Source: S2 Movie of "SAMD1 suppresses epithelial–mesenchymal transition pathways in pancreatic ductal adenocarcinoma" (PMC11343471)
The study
The authors study SAMD1, a protein that binds unmethylated CpG islands in DNA and regulates genes, in human pancreatic ductal adenocarcinoma cells. They delete the gene with CRISPR/Cas9 and compare the knockout cells with control cells in assays of growth, shape, adhesion and movement.

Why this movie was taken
It is the knockout half of a pair used to track freely moving cells; S1 Movie shows the control cells. The cells are PaTu8988t with SAMD1 knocked out, seeded sparsely (50,000 per well) on collagen-coated 6-well plates the day before imaging. Images are greyscale transmitted light (DIC, 10x objective, Zeiss LSM 780), with no fluorescent marker. Single panel, with no printed clock or scale bar. One picture was taken every 10 min for 24 h; the file has 140 frames, which at 10 min each is slightly over 23 h. Pixel scale is not given.

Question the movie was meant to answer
How do single SAMD1-knockout cells move over a day on collagen, for comparison with control cells?

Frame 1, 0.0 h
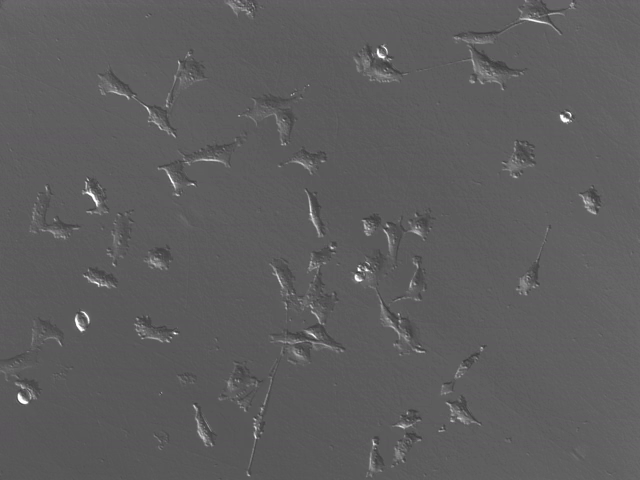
These are human pancreatic ductal adenocarcinoma cells (PaTu8988t) crawling on collagen without SAMD1, a chromatin protein that binds unmethylated CpG islands and regulates the genes there. Its loss can reach movement only indirectly, through altered expression of genes such as those for adhesion, cytoskeleton or signalling. In crawling cells generally, actin polymerisation pushes the front forward, integrins grip the collagen, and myosin II contraction pulls the rear free; speed and persistence depend on how these are balanced. Sparse seeding leaves cells room to move, so the coming day tests how far and how steadily each one travels, although any effect of the knockout needs the control movie.

After a night on collagen, most cells have attached and spread, and their shapes vary from compact with ruffled or spiky margins to spindle-shaped or multipolar. Smooth, concave edges drawn between anchored corners suggest contractile tension, probably actomyosin. Several cells extend long, thin processes, either trailing tails or outgrowths; a still frame cannot say which. Many cells stand alone, while others touch in loose pairs and chains rather than compact epithelial islands. The few round, bright cells are weakly attached and could be dividing, detaching or dying.

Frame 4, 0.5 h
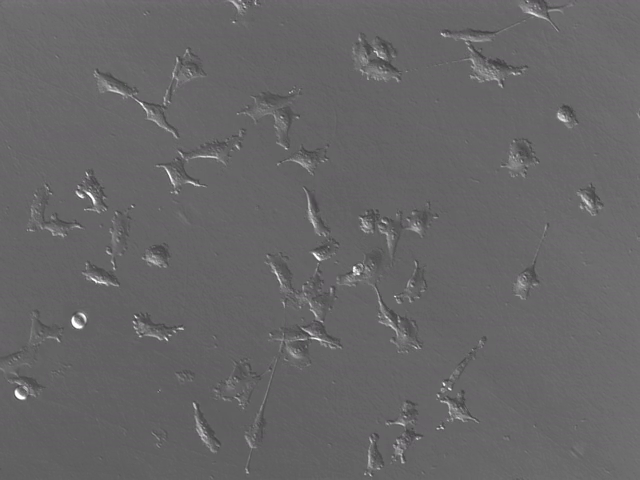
Attachment is changing faster than position: in half an hour some cells rebuild their grip on the collagen, while most spread cells rework their margins and barely travel. The round cell in the upper cluster flattens beside its neighbours, and the isolated round cell near the right side starts to flatten and put out small protrusions. Both are therefore re-adhering, probably through new integrin contacts and actin-driven spreading. Exit from mitosis could explain this, but no division was seen. In contrast, a pointed, refractile cell on the left becomes a smooth sphere within 10 minutes and stays round, which suits mitotic rounding or loss of adhesion.

Near the top, a spindle cell advances its free end away from its partner, and the bridge between them thins into a tether. The tadpole-shaped cell's body shifts slightly away from its fixed tail tip. These two processes thus look more like trailing attachments than outgrowths, with rear release probably lagging behind forward movement.

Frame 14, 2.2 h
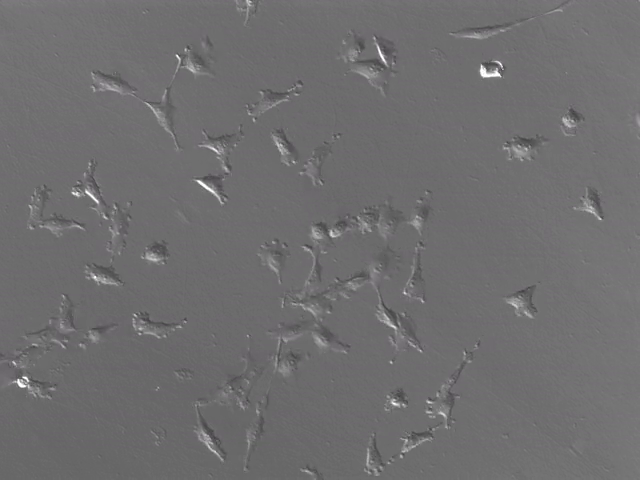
Division is now driving the largest changes, while most spread cells still reshape more than they travel. The isolated sphere on the left was in mitosis, not losing adhesion: it elongates by 0.9 h, is cleaved into two by 1.0 h, and its daughters flatten over about the next hour. They spread unequally, one broad by 1.7 h while its sister is still partly rounded. A second sphere near the left edge also becomes double-lobed around 1.0 h, so it probably divides too. At upper right, a multipolar cell pulls in its arms, is a sphere by 1.7 h and is lengthening at 2.2 h, probably entering anaphase or cytokinesis. These cells therefore can still complete division without SAMD1; the rate needs the control.

The tadpole cell loses its tail between 1.0 and 1.4 h and becomes compact and triangular, supporting delayed rear release, probably myosin-driven. The upper central cells part from one another, so their contacts are readily broken.

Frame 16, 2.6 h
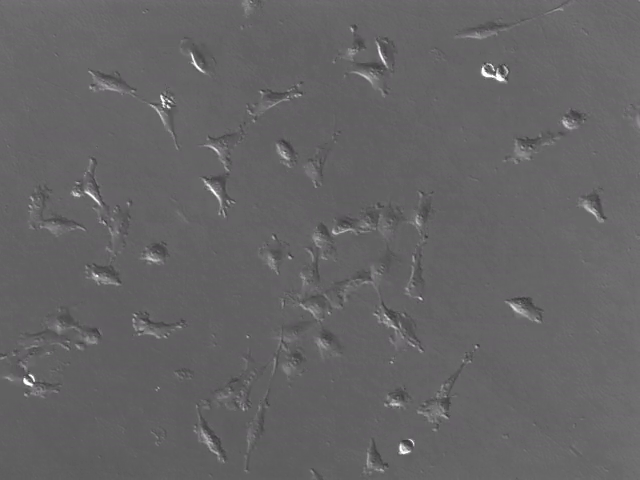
Division finishes in one cell while another enters it. The multipolar cell that rounded at upper right was indeed dividing: it is a blebbing dumbbell at 2.4 h and two round daughters at 2.6 h, so the furrow closes within about 20 minutes, as expected of an actomyosin ring. Near the bottom, a spread cell withdraws both processes from its neighbours and becomes a smooth sphere, probably entering mitosis, though detachment is not yet excluded.

Tension also breaks a cell-cell link. At upper left, a cell spreads a broad lamella away from its tethered partner at 2.4 h; by 2.6 h the tether is gone. The partner now carries a cluster of bright blebs that was absent 10 minutes before. It could be membrane and cortex collapsed by the recoil, or blebbed material shed by a dying cell that has settled there. Two central cells touch at 2.4 h and separate by 2.6 h, one becoming a compact oval. That could be contact-triggered retraction or early rounding. Adhesion is not simply lost, however: at right, a cell extends a process to its rounder neighbour.

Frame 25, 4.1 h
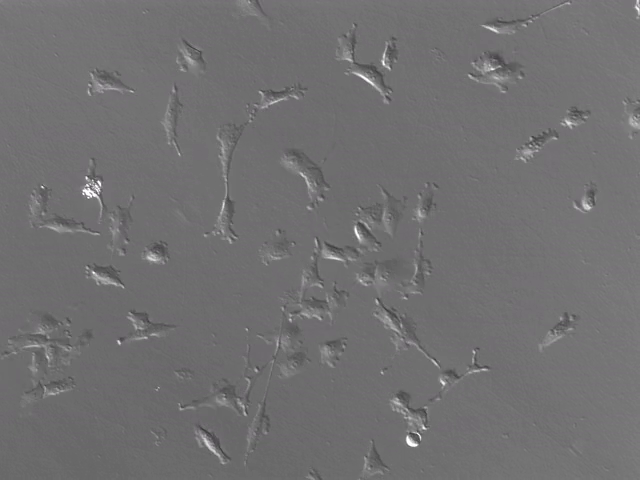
Several cells now convert reshaping into real travel. The lone spread cell at right shortens into a compact form by about 3.5 h, then elongates along a new axis, having moved roughly one body length; front and rear were probably rebuilt while it kept advancing. Near the bottom, a spindle cell joined end to end with a spread neighbour branches its free tip but hardly advances; at 4.1 h its body bulges sideways to meet another cell's process.

The right-hand pair separates, while two cells at upper centre stretch a bridge as the lower one moves off. The bright blebs on the torn-tether cell were not its own: the cluster lies free on the collagen at 2.9 h and by 3.1 h has settled on a cell at left, where the blebbed patch more than doubles by 4.0 h. It is probably debris from a dying cell, perhaps with blebbing of the cell beneath. The central oval re-spreads against its neighbour, arguing against early mitosis.

The upper-right daughters re-spread unequally over about 1.5 h. The bottom sphere remains undivided, longer than the earlier divisions took, so mitotic delay or poor adhesion are both possible.

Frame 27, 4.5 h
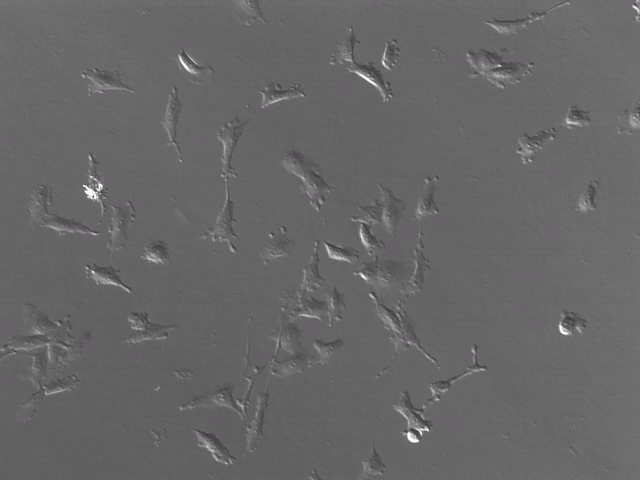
Contraction and release dominate this interval, although one long link holds. At right, the lone elongated cell holds its shape until 4.3 h, then within about 10 minutes pulls in both ends and becomes a compact, bright, lobed body. Rapid loss of grip under cortical tension would produce this; mitotic entry is possible, but the uneven surface makes it uncertain.

Near the bottom, the branched cell loses contact with its neighbour's process by 4.3 h and its body slips back slightly from the branching tip, which stays anchored. That process is not yet a committed front: adhesions at both ends are probably competing for the body.

The stretched upper-central bridge thins to a thread with a small knot but stays continuous, so this contact bears tension instead of failing. At upper left, another cell draws into a smooth-edged crescent, probably by actomyosin contraction. New contacts still form, as a central-lower cell extends to its neighbour. The bottom sphere stays undivided after almost two hours, favouring mitotic delay or poor adhesion over rapid division. At left, the blebbed mass still caps its cell.

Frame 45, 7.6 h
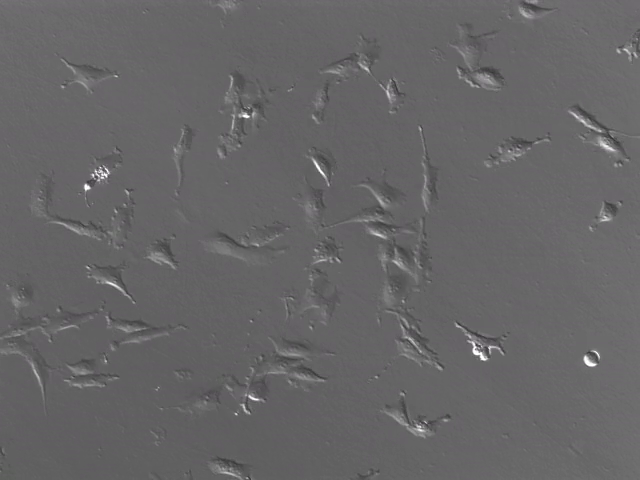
Rounding now ends either in re-spreading or in division. The lone cell at right re-spreads into a triangle by 5.5 h without dividing, so its earlier contraction was not mitosis. It elongates by 6.7 h, then becomes a smooth sphere by 7.1 h; mitotic entry and renewed loss of adhesion are both possible.

The bottom sphere becomes two bodies at 4.7-4.8 h, probably dividing after two hours round; a blebbing mass remains and flattens by about 7 h. Its spread neighbour apparently rounds at 5.2 h, shifts up against the branched cell within about 20 minutes, perhaps dragged by retraction fibres, and cleaves there at 7.4 h. The branched cell's body reaches its anchored fork by 5.7 h, so that process did guide movement.

At upper left, the long tether parts between 5.4 and 5.7 h, while three cells gather. One is drawn in along its thread, is a sphere by 6.4 h and cleaves by 7.1 h; one daughter spreads while her sister is still round. At left, the blebbed mass gathers at one end of its cell, which keeps extending, weakening the case for apoptosis of that cell.

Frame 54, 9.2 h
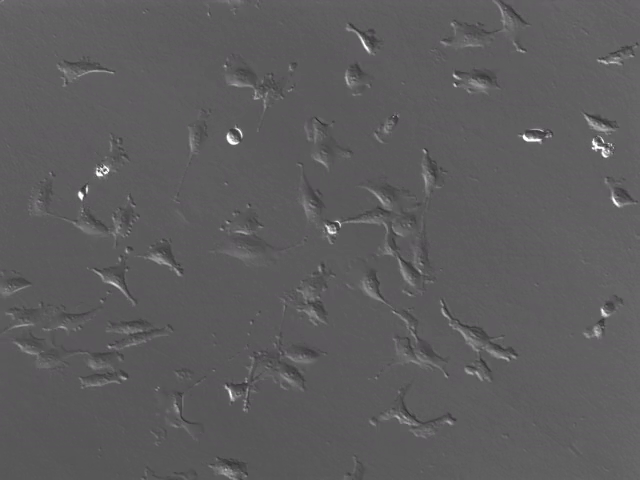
Division again drives the fastest changes, and it settles an open question: the lone sphere at far right was in mitosis. It is two round daughters by 7.9 h, and they respread unequally, one flattening from 8.3 h while its sister stays round. By 9.2 h they have moved apart but remain joined by a thin strand, perhaps a midbody bridge or retraction fibre. In the upper-right pair, one cell is a sphere by 8.6 h and a blebbing, multi-lobed body at 9.2 h, as expected in cytokinesis. Its neighbour to the left withdraws its long process after 8.3 h and becomes a compact oval, probably another mitotic entry. The lowest cell of the upper-left group also lets go of the others and rounds by 8.6 h.

The daughters beside the branched cell spread by about 8.8 h, one lying along it and the other just apart.

Between divisions, contacts keep breaking. The upper-central bridge is lost by 7.9 h, and its cells disperse. At left, a bright, pointed body with a thin tail separates from the blebbed mass by 8.3 h and comes to rest against another cell, consistent with breakdown of detached or dying material, not crawling.

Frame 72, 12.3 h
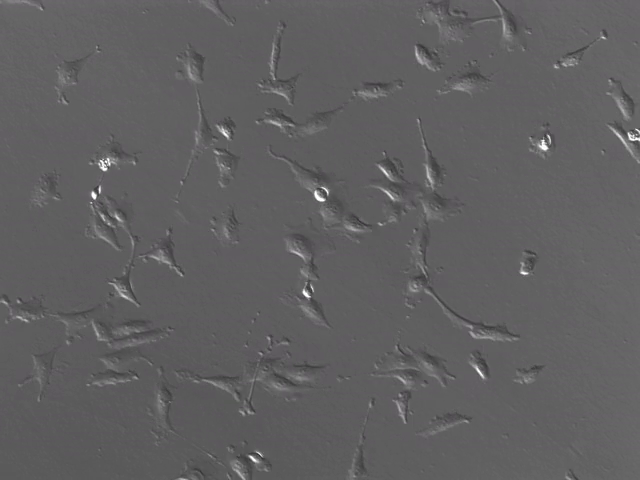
Division continues alongside steadier travel. The sphere beside the upper-left group was mitotic: two daughters appear by 10.2 h and flatten over the next 1-2 h. Rounded cells become double in the lower-central group at 10.0 h and beside the blebbed cell at left at 10.9 h, the latter only about half an hour after rounding. A cell below the centre, anchored by threads at both poles, rounds by 11.6 h and is two daughters at 11.9 h, which stay in line between those threads. Another central cell has been round since about 10.9 h, undivided. The former long oval at upper right, round from 9.3 h, furrows at 11.4 h and stays lobed as it re-adheres, so separate daughters are unconfirmed.

The large flat central cell moves roughly a body length toward its long process, then shortens it, so here the process leads. The far-right sisters lose their strand and separate; one leaves view while the other re-rounds, elongates and keeps moving, showing that full spreading is not required for displacement. Not all contacts are brief: a stretched bridge right of centre survives from about 9.8 h to 12.3 h, probably with enough adhesion to bear tension.

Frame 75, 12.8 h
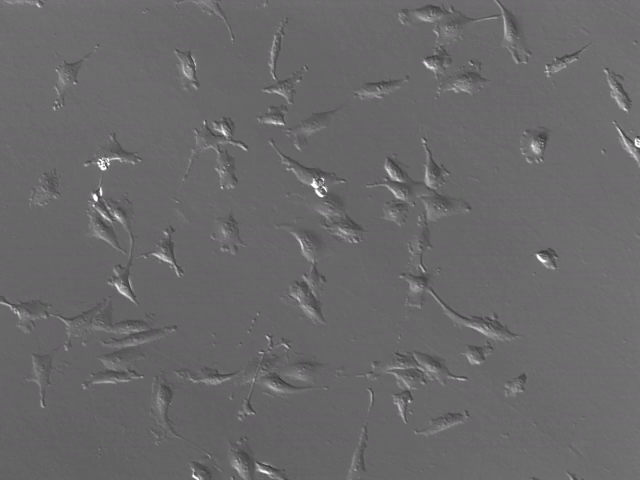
Division and fast tail release dominate this half hour. The central rounded cell was in mitosis: it elongates by 12.4 h and is two round daughters by 12.6 h. Round since about 10.9 h, it took over an hour and a half, slower than some earlier divisions but neither stalled nor merely weakly attached.

At upper left, the long bipolar cell loses its connection to the cell above by 12.4 h. Its freed process is withdrawn within about 10 minutes, probably by elastic recoil and myosin contraction. By 12.8 h the cell has gathered against two neighbours and extended a new arm along a different axis, so release is followed by repolarisation. At upper right, the tadpole-shaped cell also loses its tail tip as its opposite end advances slightly, consistent with rear release.

The formerly spherical upper-right cell spreads a lamella around much of its edge. Its two lobes are now one body and no second cell lies nearby, so cytokinesis may have failed, although a nucleus count is not possible. The small far-right cell shifts roughly a body length while staying compact. The stretched bridge still holds, as the cell at its upper end flattens and presumably gains anchorage.

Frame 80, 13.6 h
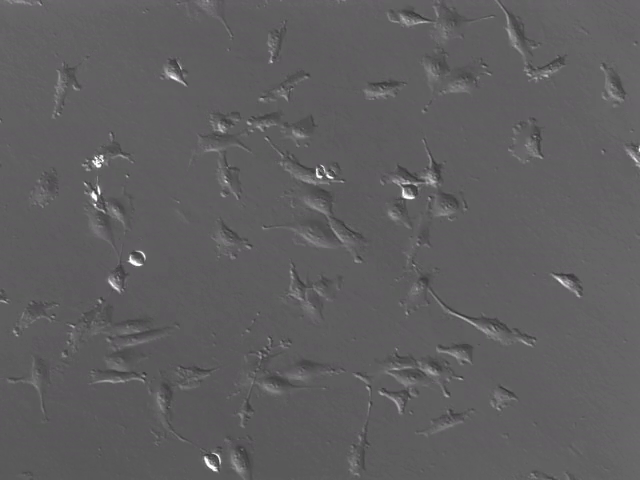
Adhesion release runs ahead of a probable new round of mitosis, while one compact cell keeps travelling. The three-armed cell at left thins to taut edges by 13.3 h, withdraws its arms within about 10 minutes, and is a smooth sphere at 13.5 h, probably entering mitosis. Cells near the bottom and in the right-central cluster also become compact and bright, but their rounding is too incomplete to tell mitotic entry from detachment.

The upper-central spindle and its lower neighbour stay linked until 13.5 h, then separate within about 10 minutes as the spindle shortens, consistent with tension-driven release. At left, a cell similarly frees itself from contacts on both sides. The small far-right cell advances another body length while lengthening. The stretched bridge still holds as its lower cell pushes a front away.

The central daughters remain small and rounded an hour after appearing, perhaps poorly anchored against their neighbour; failing viability is also possible. In contrast, the upper-right lamellar cell keeps spreading.

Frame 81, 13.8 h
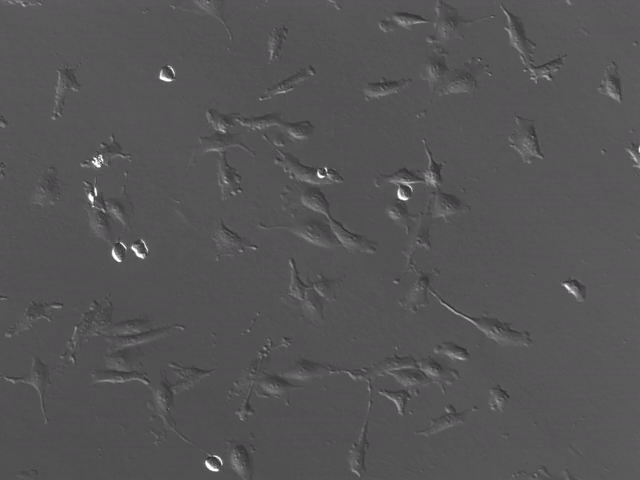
Rounding spreads to several cells, and most of these are probably entering mitosis. The solitary compact cell at upper left draws in its pointed tail and becomes a smooth sphere within 10 minutes; the bottom cell and the one in the right-central cluster, ambiguous before, also round more fully. The bottom cell keeps a thin link to its neighbour, so rounding need not sever every attachment. None has divided yet, so detachment is still possible.

At left, the cell hanging below its neighbours by a thin tether leaves its spot and appears as a rounded body close beneath them, beside the earlier sphere. It probably lost its lower adhesions and was pulled in by tether tension. The earlier sphere is now lobed, perhaps starting to divide.

One central daughter now looks flatter while her sister stays round, favouring slow, unequal re-adhesion over failing viability. The upper-right lamellar cell pulls its margin into taut, cornered edges, suggesting firmer anchorage under contraction. The stretched bridge holds.

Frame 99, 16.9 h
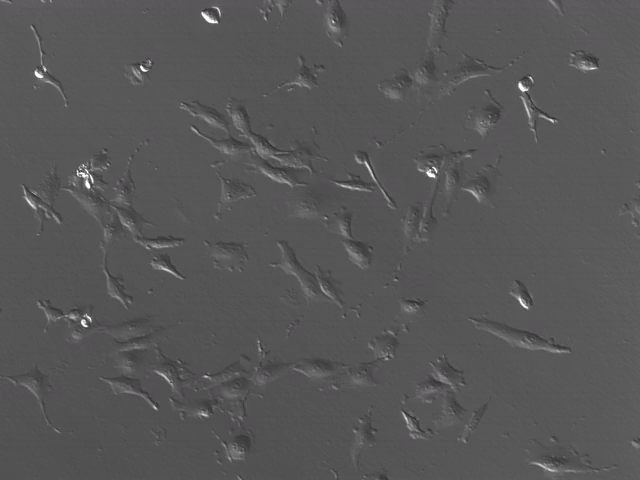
A wave of division explains the earlier rounding: at least nine cells cleave between about 14.0 and 15.7 h. The two spheres below the left group are both pairs by 14.3 h, so the cell pulled in by its tether was also dividing. In the right-central cluster one cell cleaves at 14.0 h; its process-bearing neighbour rounds by 14.2 h and cleaves at 14.7 h. The bottom sphere divides at 14.5 h, and one daughter stretches along the retained link, which may have guided re-spreading. The solitary upper-left sphere is double at 15.0 h and another farther left at 15.7 h, while two neighbours at lower left round together at 14.7 h and cleave at 15.2-15.4 h. Several pairs re-spread unequally, one sister flattening while the other stays round.

The long stretched bridge fails between 14.3 and 14.5 h, after more than four hours. Its lower cell keeps a short tail, then becomes a long spindle, so release frees it to repolarise. The small far-right cell loops back to meet this spindle by about 15.4 h, stays against it for about an hour and leaves by 16.9 h: contact deflects or delays it without lasting adhesion. Centrally, several cells lengthen and align side by side, so some groupings persist.

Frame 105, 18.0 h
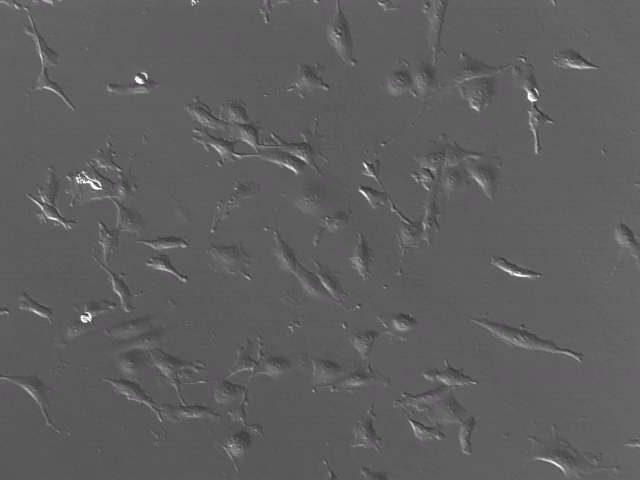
Re-adhesion and repolarisation now outpace division, as poorly attached cells regain grip and build new axes. The small far-right cell stays compact until about 17.3 h, pushes out a protrusion, and is a thin spindle by 18.0 h, having also advanced. A compact traveller can thus switch to an elongated form within roughly 40 minutes, probably by actin-driven extension onto firmer adhesions.

At upper left, the sphere between two processes, a daughter of the recent division there, flattens by 17.3 h and lengthens. In the right-central cluster, the remaining bright rounded cell is apparently a daughter of the 14.7 h division; it spreads only between 17.6 and 18.0 h, about three hours later. A round sister beside the bar-shaped cell at upper left stays weakly attached. One new division joins these: at upper right, a sphere sitting on a branched cell cleaves at 17.1 h, and one daughter begins to flatten by 17.8 h.

Contacts form and break together. The club-shaped central cell extends its thin process to the flat cell below by about 17.6 h, then its opposite end contracts into a small spiky body; its neighbour pulls in a tail within 10 minutes. A cell at upper right joins its elongated neighbour, while the central stacked pair separates and the lower chain opens.

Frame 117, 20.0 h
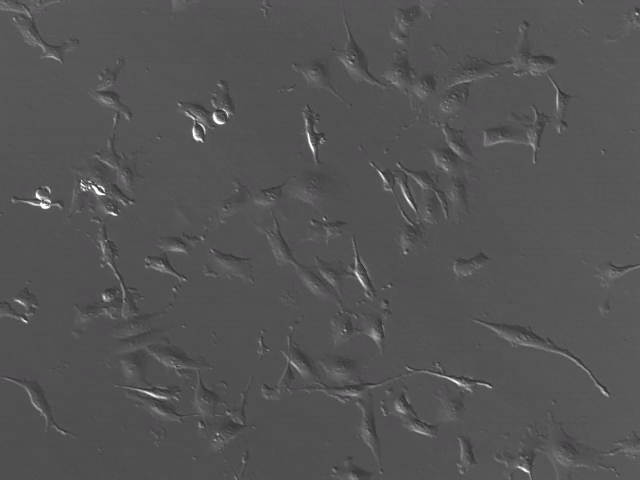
Cell groups now come apart faster than new ones settle, and division contributes again. From the upper-left cluster, cells stretch out to the right; the foremost parts from its companions by about 18.8 h and reaches the spiky central cell by 19.2 h. That link is drawn out and fails between 19.5 and 19.7 h, and the central cell becomes a short spindle, consistent with traction overcoming weak cell-cell adhesion. Of those left behind, one rounds by 19.3 h, and an elongated cell contracts into a teardrop after 19.9 h, possibly two mitotic entries. At far left, a branched cell rounds by 18.3 h and cleaves amid blebs at 19.2-19.3 h, about an hour later; one daughter flattens by 19.5 h. The larger sphere beside the other at 19.7 h is probably a neighbour that has rounded.

Weak attachment proves recoverable: the round sister of the bar-shaped cell apparently spreads by 20.0 h, nearly five hours after division, as does a round daughter at lower left. The small far-right traveller's spindle form is brief; it collapses by 18.6 h, then spreads a small lamella. The large spindle nearby instead lengthens one process while its body hardly moves, so protrusion outpaces rear release. Near the bottom, cells joined end to end keep their link from 18.6 h.

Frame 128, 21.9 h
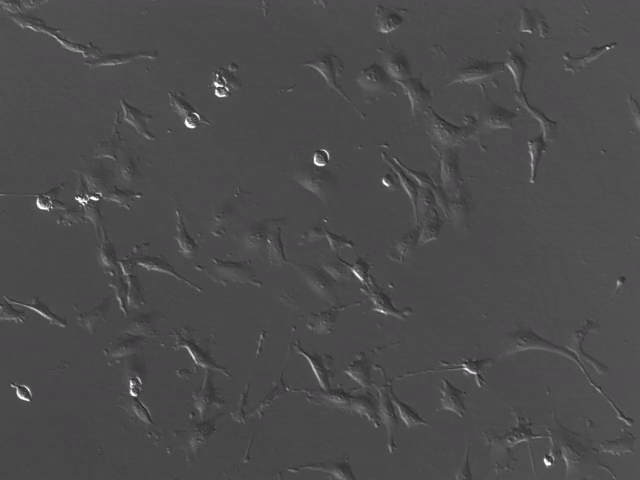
Mitosis again drives the fastest changes, while travelling cells begin to join others. At lower left, a spindle becomes a sphere by 20.7 h and two round daughters by 21.4 h. Timing varies widely: of the two upper-left cells suspected of entering mitosis, the one round since 19.3 h is lobed and probably dividing only at 21.8-21.9 h, while its teardrop neighbour is round by 20.2 h and still single.

The cell that had led the upper-left chain reaches the tadpole-shaped cell above at 20.7 h, then contracts by 21.1 h to an oval held by thin threads, probably retraction fibres, and is a sphere by 21.6 h. Mitotic entry is likely, but not yet proven. The bottom-left spindle collapses after 21.6 h.

The large right-hand spindle finally releases its rear after 20.7 h and broadens, while its long process extends. A neighbour crawls more than a body length to meet that process. The small traveller apparently joins the right-central cluster, so contact can also halt wandering.

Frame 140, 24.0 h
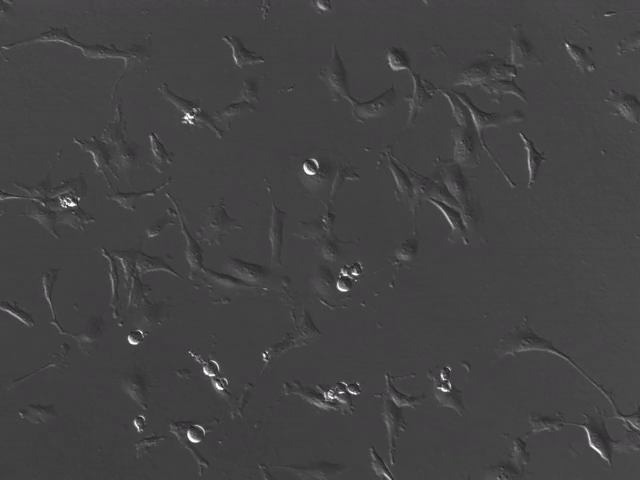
Mitotic rounding reaches many cells as the day ends, and knockout cells still divide, some quickly and others after long delays. The collapsed bottom-left spindle was entering mitosis: it is round at 22.1-22.3 h, double at 22.4 h and flattening by 23.0 h. The lobed upper-left cell leaves two spread, separated bodies, supporting division, but its former teardrop neighbour stays round for about three and a half hours before becoming blebbed and irregular at 24.0 h; late cytokinesis or apoptosis are both possible. The central sphere remains single, so mitosis there is still unproven.

The cell with the long leftward process withdraws it by 22.4 h, stays round and is double at 24.0 h, probably dividing. It is one of at least four sites across the centre and lower half where rounded cells are double or lobed at 24.0 h, while another large sphere near the bottom, round since 22.6 h, stays single. Rounding thus interrupts migration as adhesions and processes are dismantled.

Elsewhere, the upper-right chain breaks by 23.0 h, while two left-central spindles stay joined end to end. The large right spindle keeps its long process but its body barely moves. Overall, travel is intermittent, punctuated by contact, release and division; attributing this to SAMD1 loss requires the control movie.

